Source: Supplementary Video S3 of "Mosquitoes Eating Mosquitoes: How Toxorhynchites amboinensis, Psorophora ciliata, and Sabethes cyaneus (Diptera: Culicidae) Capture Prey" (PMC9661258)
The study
The authors use high-speed filming through magnifying optics to compare how the larvae of three predatory mosquito species capture other mosquito larvae in water.

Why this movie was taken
It is one of five videos of Sabethes cyaneus, a facultative predator from a laboratory colony. The printed label reads: strike, L3 Sabethes on L2 Aedes (third-instar predator, second-instar prey), 2142 frames per second, 0.5x. The larvae are unstained and free in water in a small container; colours are natural. The paper used Aedes albopictus or Ae. aegypti as prey; which one is here is not stated. Mosquito larvae carry mandibles and maxillae on the head and a siphon at the rear. Single panel, no clock or scale bar. Unsure: whether 0.5x is magnification, whether the view is from the side or from below, and the playback speed (about half the file's frames are duplicates). The methods text gives other frame rates and fourth-instar predators.

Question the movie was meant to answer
How do the predator's body and head parts move during an encounter with a prey larva, and what happens to the prey?

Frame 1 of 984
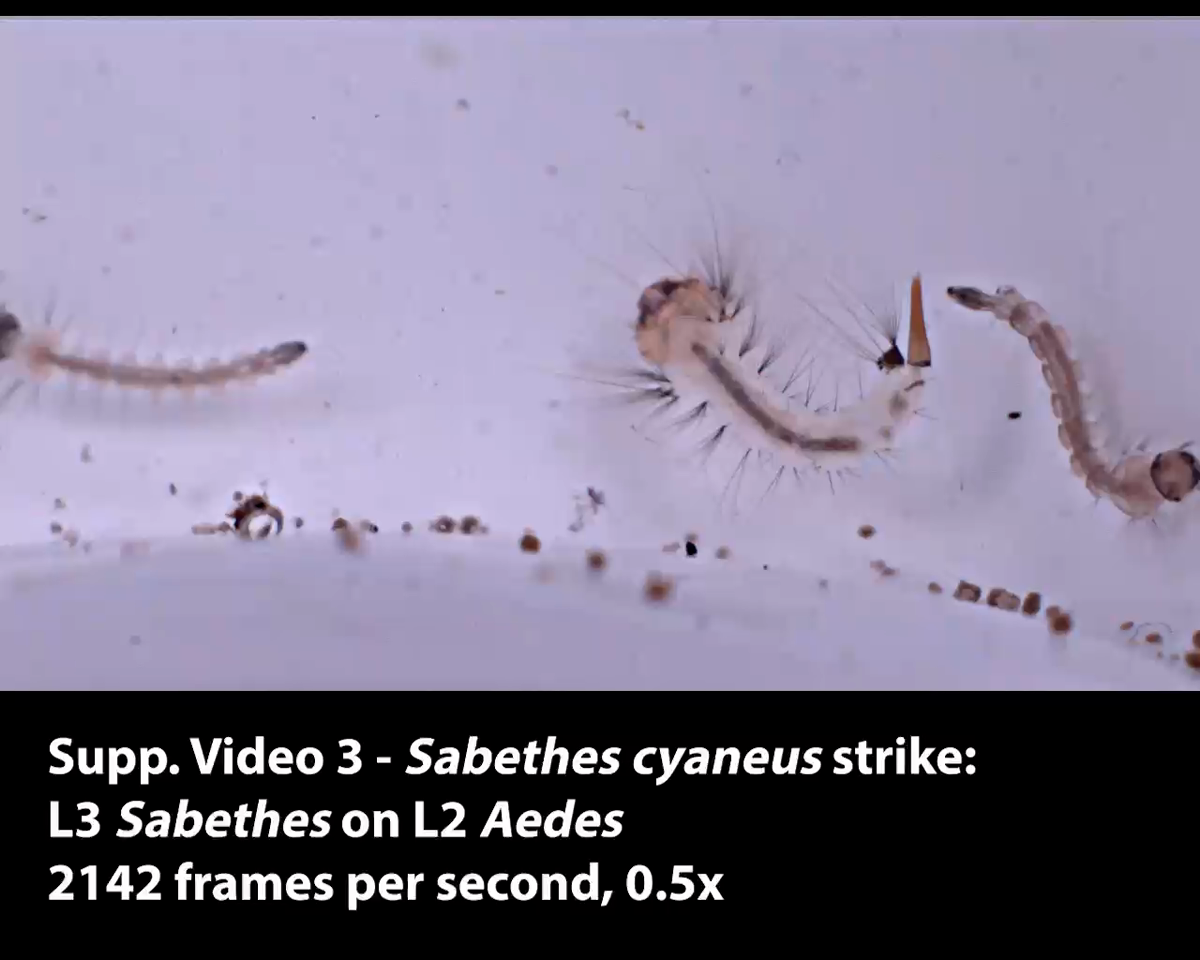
The central animal is the predator, a third-instar Sabethes cyaneus, hanging in water between two smaller, slimmer Aedes larvae. Its body is a flexible, water-filled tube: segmental muscles bend it against internal fluid pressure, so the soft abdomen can arch while the hard head capsule carries the mandibles and maxillae. Tufts of stiff setae along the thorax and abdomen probably sense water movement and add drag. At the rear, the long, tapering, sclerotised siphon, normally the breathing tube, stands beside the dark saddle of the anal segment with its fan of long setae. The dark line through the translucent body is the food-filled midgut, so this facultative predator has already been feeding, though on what cannot be told.

The experiment asks how this larva brings prey to its jaws, and whether head, trunk or tail does the reaching.

No contact is visible yet. The predator's abdomen is already curved, which could be a resting posture or the start of a strike. Its head faces away from the nearer Aedes, whose own siphon end lies just beyond the predator's tail. The other Aedes lies well clear, beyond the predator's head. Both prey look intact.

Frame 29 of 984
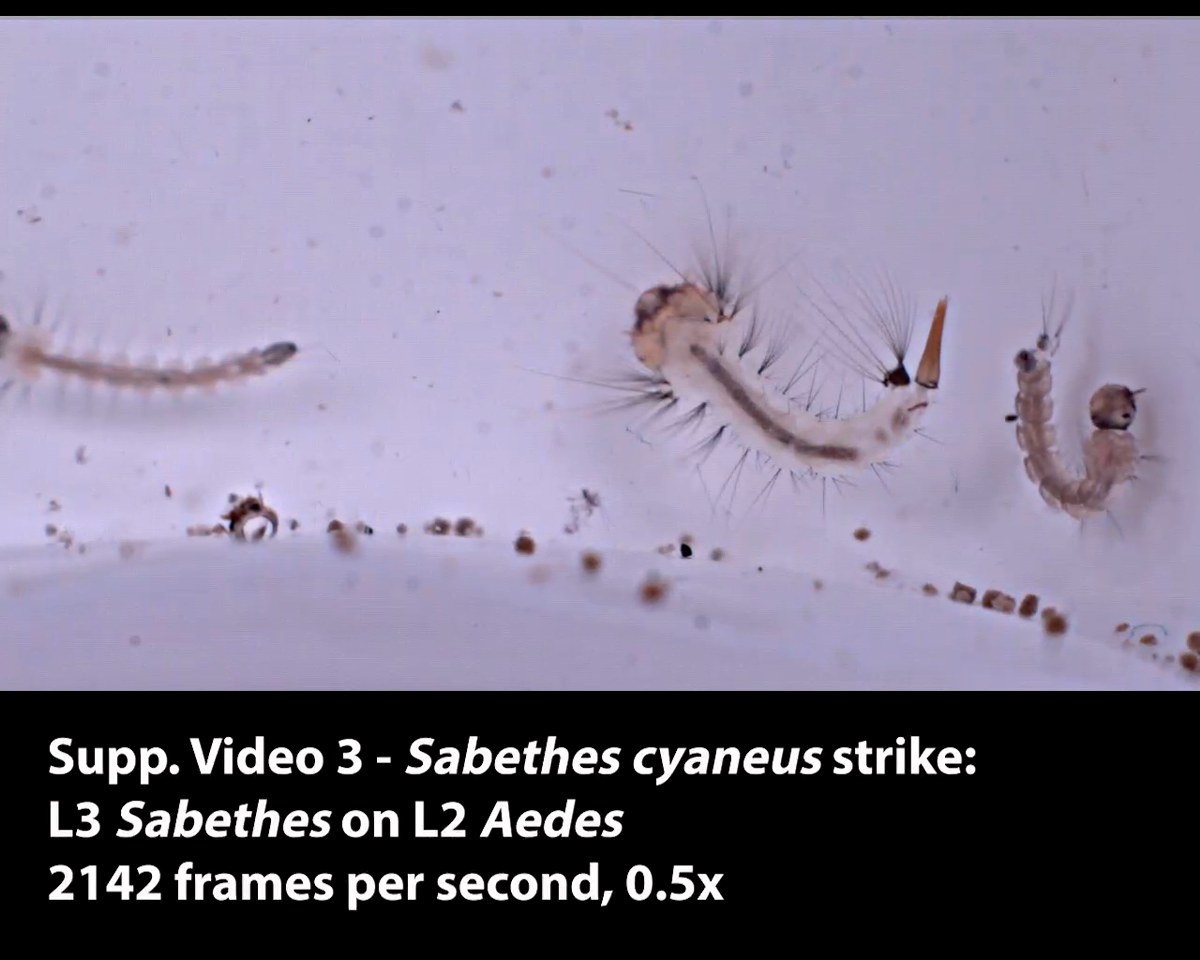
The nearer Aedes is bending itself into a tight U, most likely the first half of a swimming stroke. Longitudinal muscles along one flank probably shorten while internal fluid pressure keeps the trunk from collapsing. The head and thorax swing round toward the tail, while the abdomen draws away from the predator's siphon. The prey also seems to roll: its siphon, first seen lengthwise, is now almost end-on, and the setae of its anal segment come into view beside it. It may be fleeing a disturbance sensed in the water, or simply swimming, since no contact precedes the bend.

The predator is slowly uncurling. Its midgut bend opens by roughly ten degrees as the siphon tilts outward by a similar amount, and the anal fan looks more open. Because the trunk straightens along its length, this is not a twitch of the tail alone. It could be slow extension by trunk muscles or elastic relaxation after an earlier bend; flow from the prey could add a little at the tail. Nothing yet resembles a strike. The far Aedes glides slowly away without visibly bending.

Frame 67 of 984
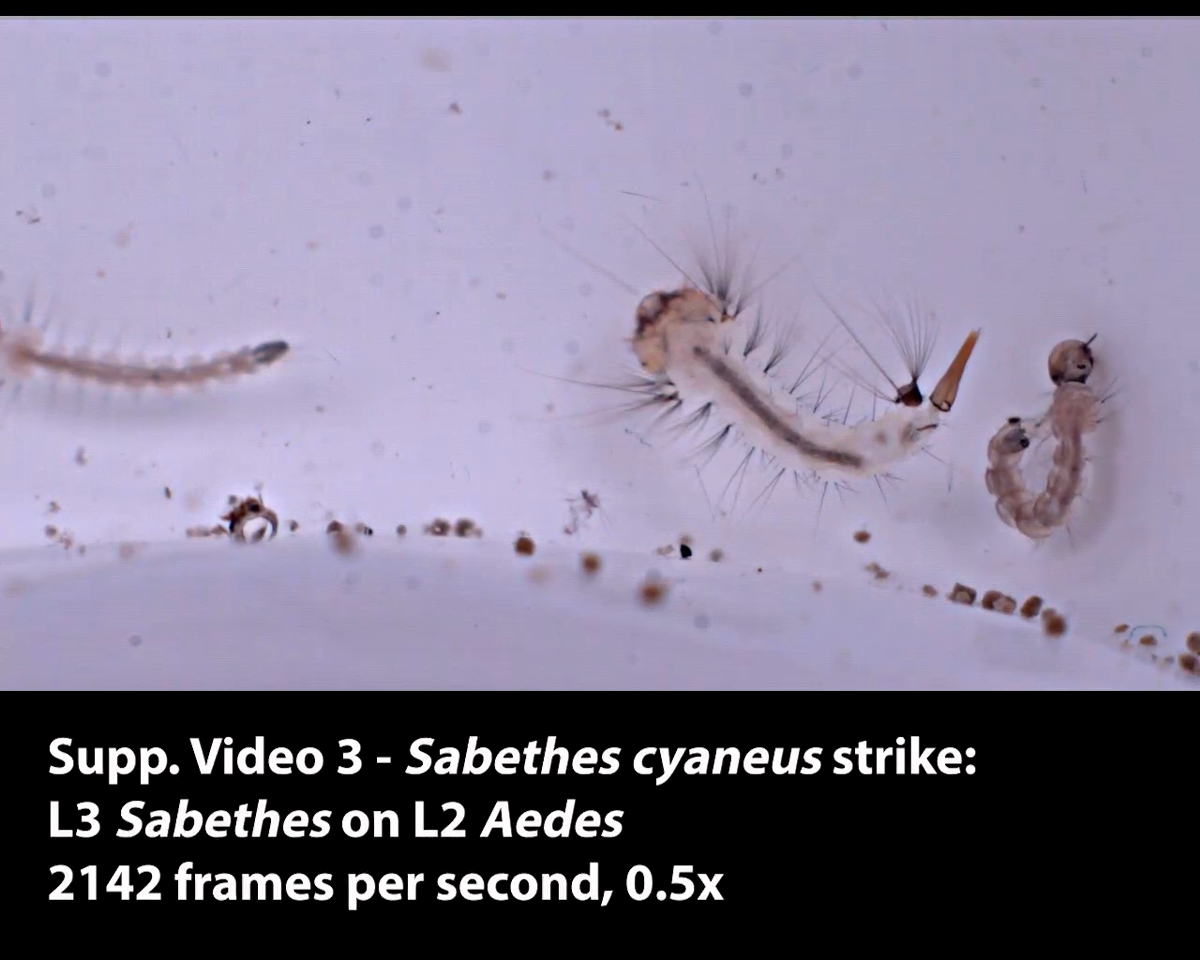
The nearer Aedes completes its bend and begins to slip past itself. Its tail end curls inward until the terminal segments come beside the head and thorax. The head then slides beyond the tail as the loop narrows, so the head leads away. Muscles shortening along the inside of the curve probably drive this, with water pressing back on the moving trunk. The loop also shifts slightly toward the predator, so this stroke has not carried the prey clear of it.

The predator keeps uncurling at both ends. The siphon and the anal-fan base swing outward together, and the midgut bend falls to nearly 40 degrees as the front trunk turns the head slightly outward too. Such a coordinated opening of the whole trunk fits muscle action or elastic recoil in the predator better than flow pushing the setae. It carries the siphon toward the prey, but it is the opposite of a fold, so it need not be aimed. There is still a gap between siphon and prey, and the jaws are not involved.

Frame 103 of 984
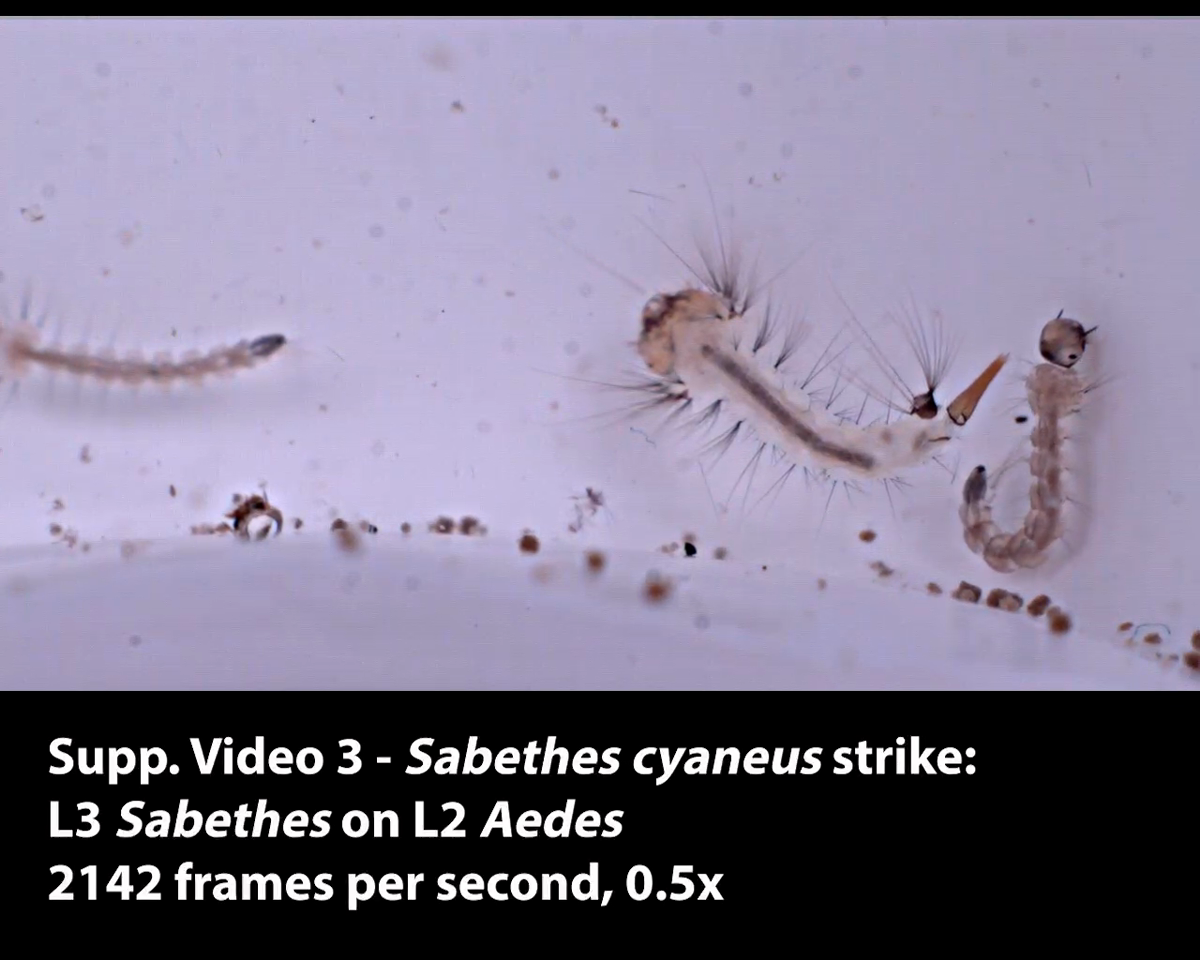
The nearer Aedes is unrolling its loop from front to back. Its thorax and front abdomen are now nearly straight, and the remaining bend sits in the rear abdomen, turning the U into a J. This looks like a bending wave passing tailward, probably as muscles along the inside of the curve relax in front and stay shortened behind. The tail swings outward and the siphon turns lengthwise again. The stroke gains little distance: the head moves slightly forward, but the body drifts toward the predator.

The predator continues to straighten. Its siphon swings down and outward until it is narrowly short of the prey's head and thorax, the anal segment moving with it, while the midgut bend drops below 30 degrees and the front trunk turns outward as well. The tail keeps turning while the prey's tail moves away, so drag from the prey is a poor explanation. Slow extension of the whole trunk by its muscles, or its elastic return from a curl, fits better than a tail aimed alone. No contact is visible.

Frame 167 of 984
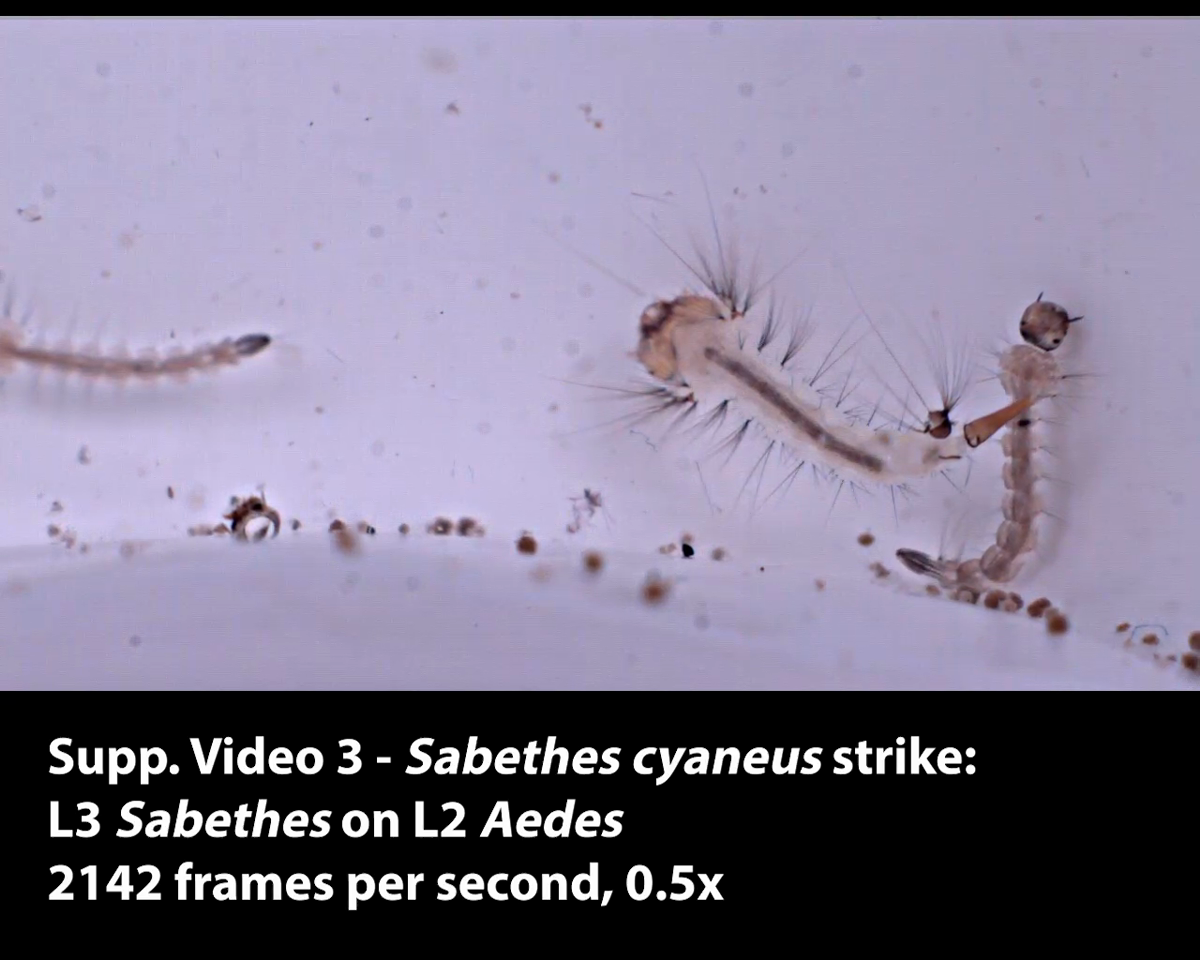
The predator's siphon now reaches the prey's front end. Both animals close the gap: the siphon keeps swinging outward and down while the Aedes drifts toward it, carried by its own stroke. The siphon tip first crosses the edge of the thorax, then lies across the junction of thorax and abdomen. It appears to lie on the viewer's side, so this may be contact or only overlap in depth. The prey's trunk shows no clear dent or flinch, so a forceful hit is unlikely.

The siphon's swing remains part of a general straightening: the predator's midgut bend falls from nearly 30 to about 10 degrees, its head turning outward with the front trunk as the last segments extend. The motion is also slowing, as expected if a relaxing trunk is damped by water, although gentle muscle extension would look similar. The stiff siphon could serve as a lever to sweep prey, but no sweep is visible yet.

The Aedes continues its stroke steadily. The bend moves farther back, opening the J into an L, and its siphon swings out beneath the predator's tail.

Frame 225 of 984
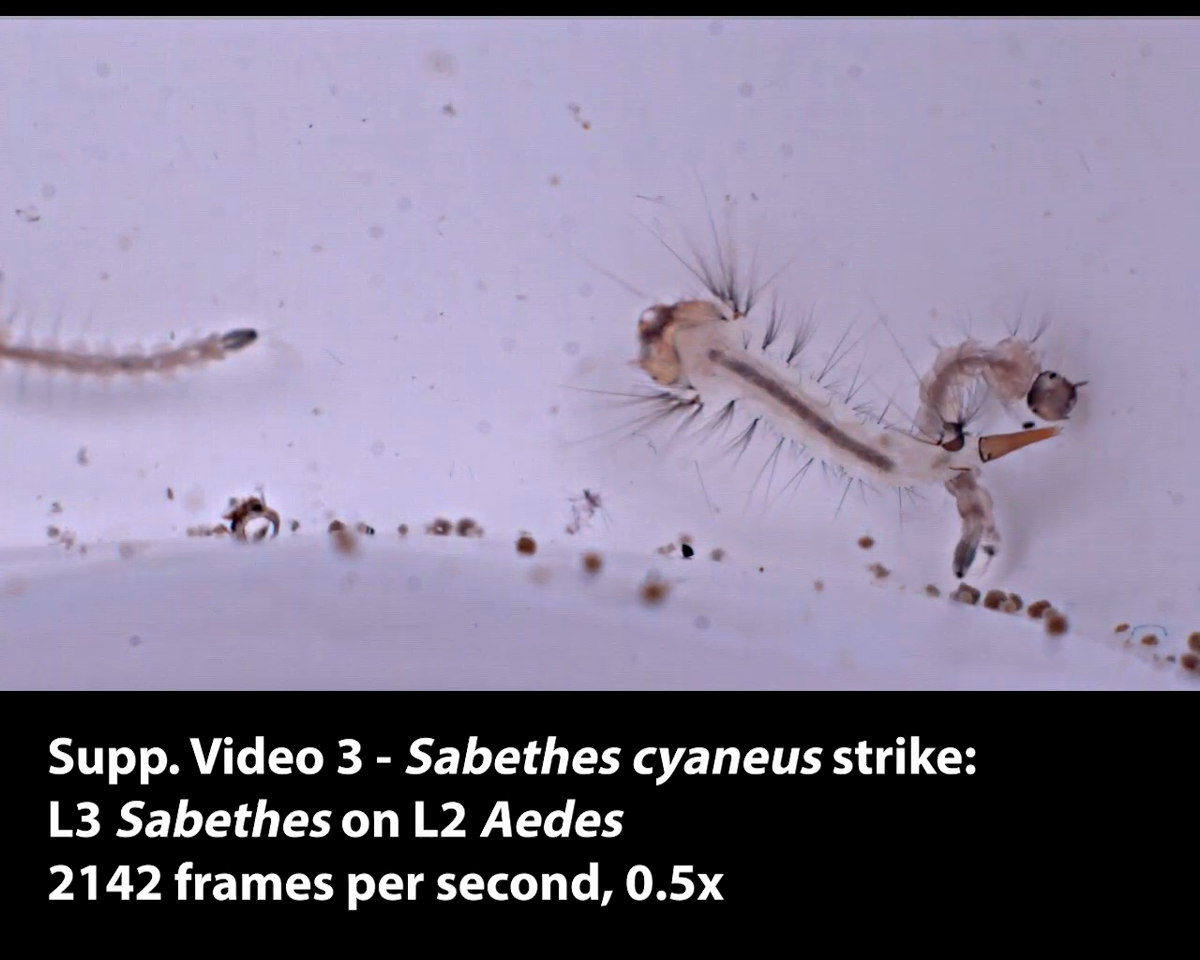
The nearer Aedes starts the opposite half of its swimming stroke, bending first at the front. Its head tips away from the predator, then the thorax and front abdomen follow into a hook. For a moment the trunk is S-shaped, with the new bend in front and the old one unwinding behind; the tail then swings down below the predator's tail. Muscles of the other flank are probably now shortening in sequence from front to back, which supports the tailward bending wave. Contact with the siphon might have prompted the turn, but normal alternation of strokes explains it too.

The bend pushes the prey's mid-abdomen toward the predator, behind its anal segment, so the front end now arches around the siphon. The trunk slips from siphon tip to base without catching or visibly denting, so at least part of the overlap is probably depth, and nothing is pinned. The predator's siphon keeps levelling, by about 15 degrees, as its trunk reaches a straight line from its earlier curl. Prey movement, more than any sweep, is closing the distance.

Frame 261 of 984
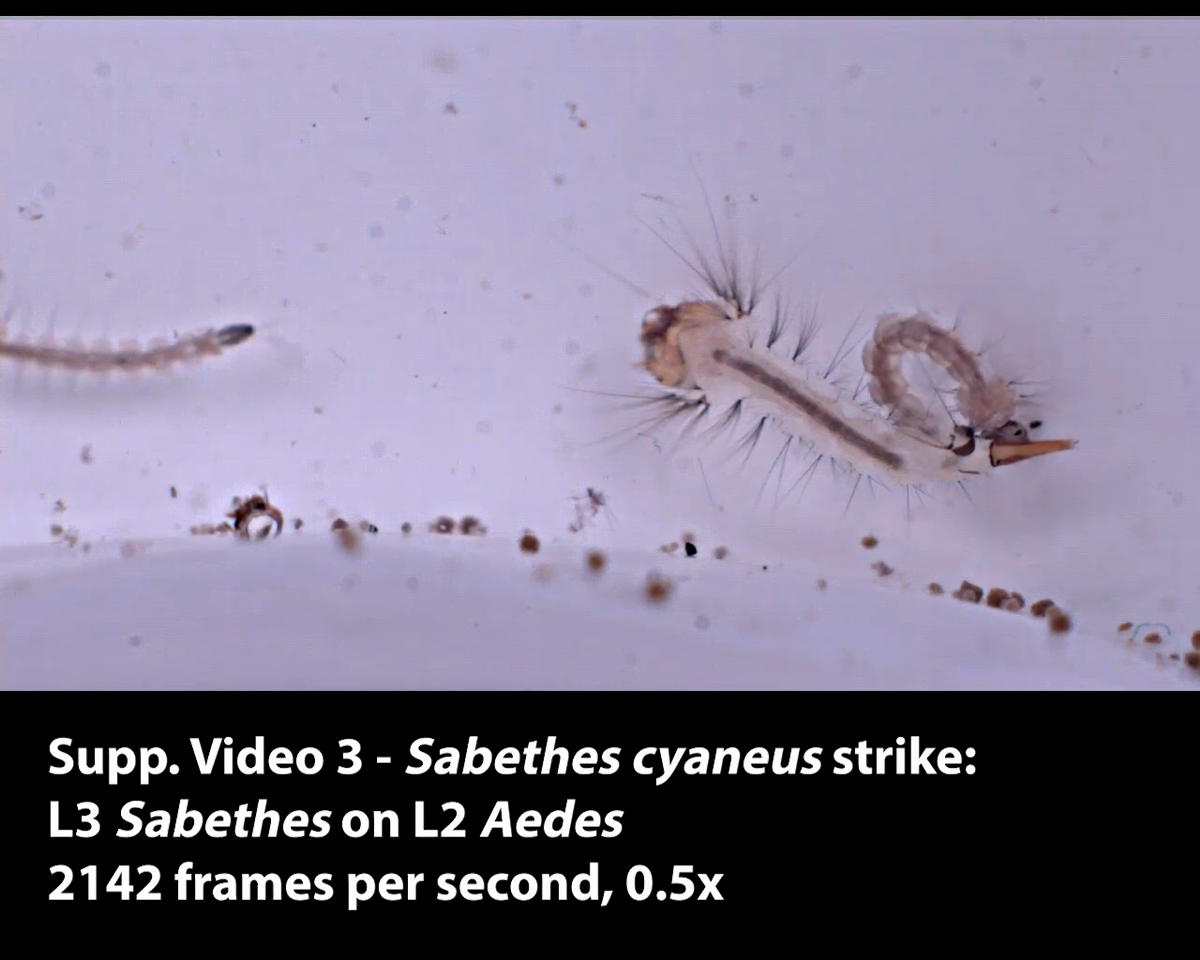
The Aedes carries its second bend through most of its body, closing from a hook into an almost complete loop. The head swings down to the predator's siphon and slips behind it, while the tail is drawn up behind the predator's last abdominal segments until siphon and anal segment are hidden. Muscles on the inner flank are probably now shortened along much of the trunk, pulling both ends inward as the mid-abdomen arches toward the predator's front.

The hidden parts show that the prey passes on the far side of the predator's tail. The loop surrounds the predator's anal fan only in this view, and its tail retracts smoothly, without a visible snag, so nothing shows it is gripped. Light touch remains possible, and the long setae could feel it.

The predator's siphon levels a little further. Its rear trunk has stopped turning, but its front trunk still creeps outward, so the body passes just beyond straight. Its jaws remain far from the prey, so the strike has not visibly begun.

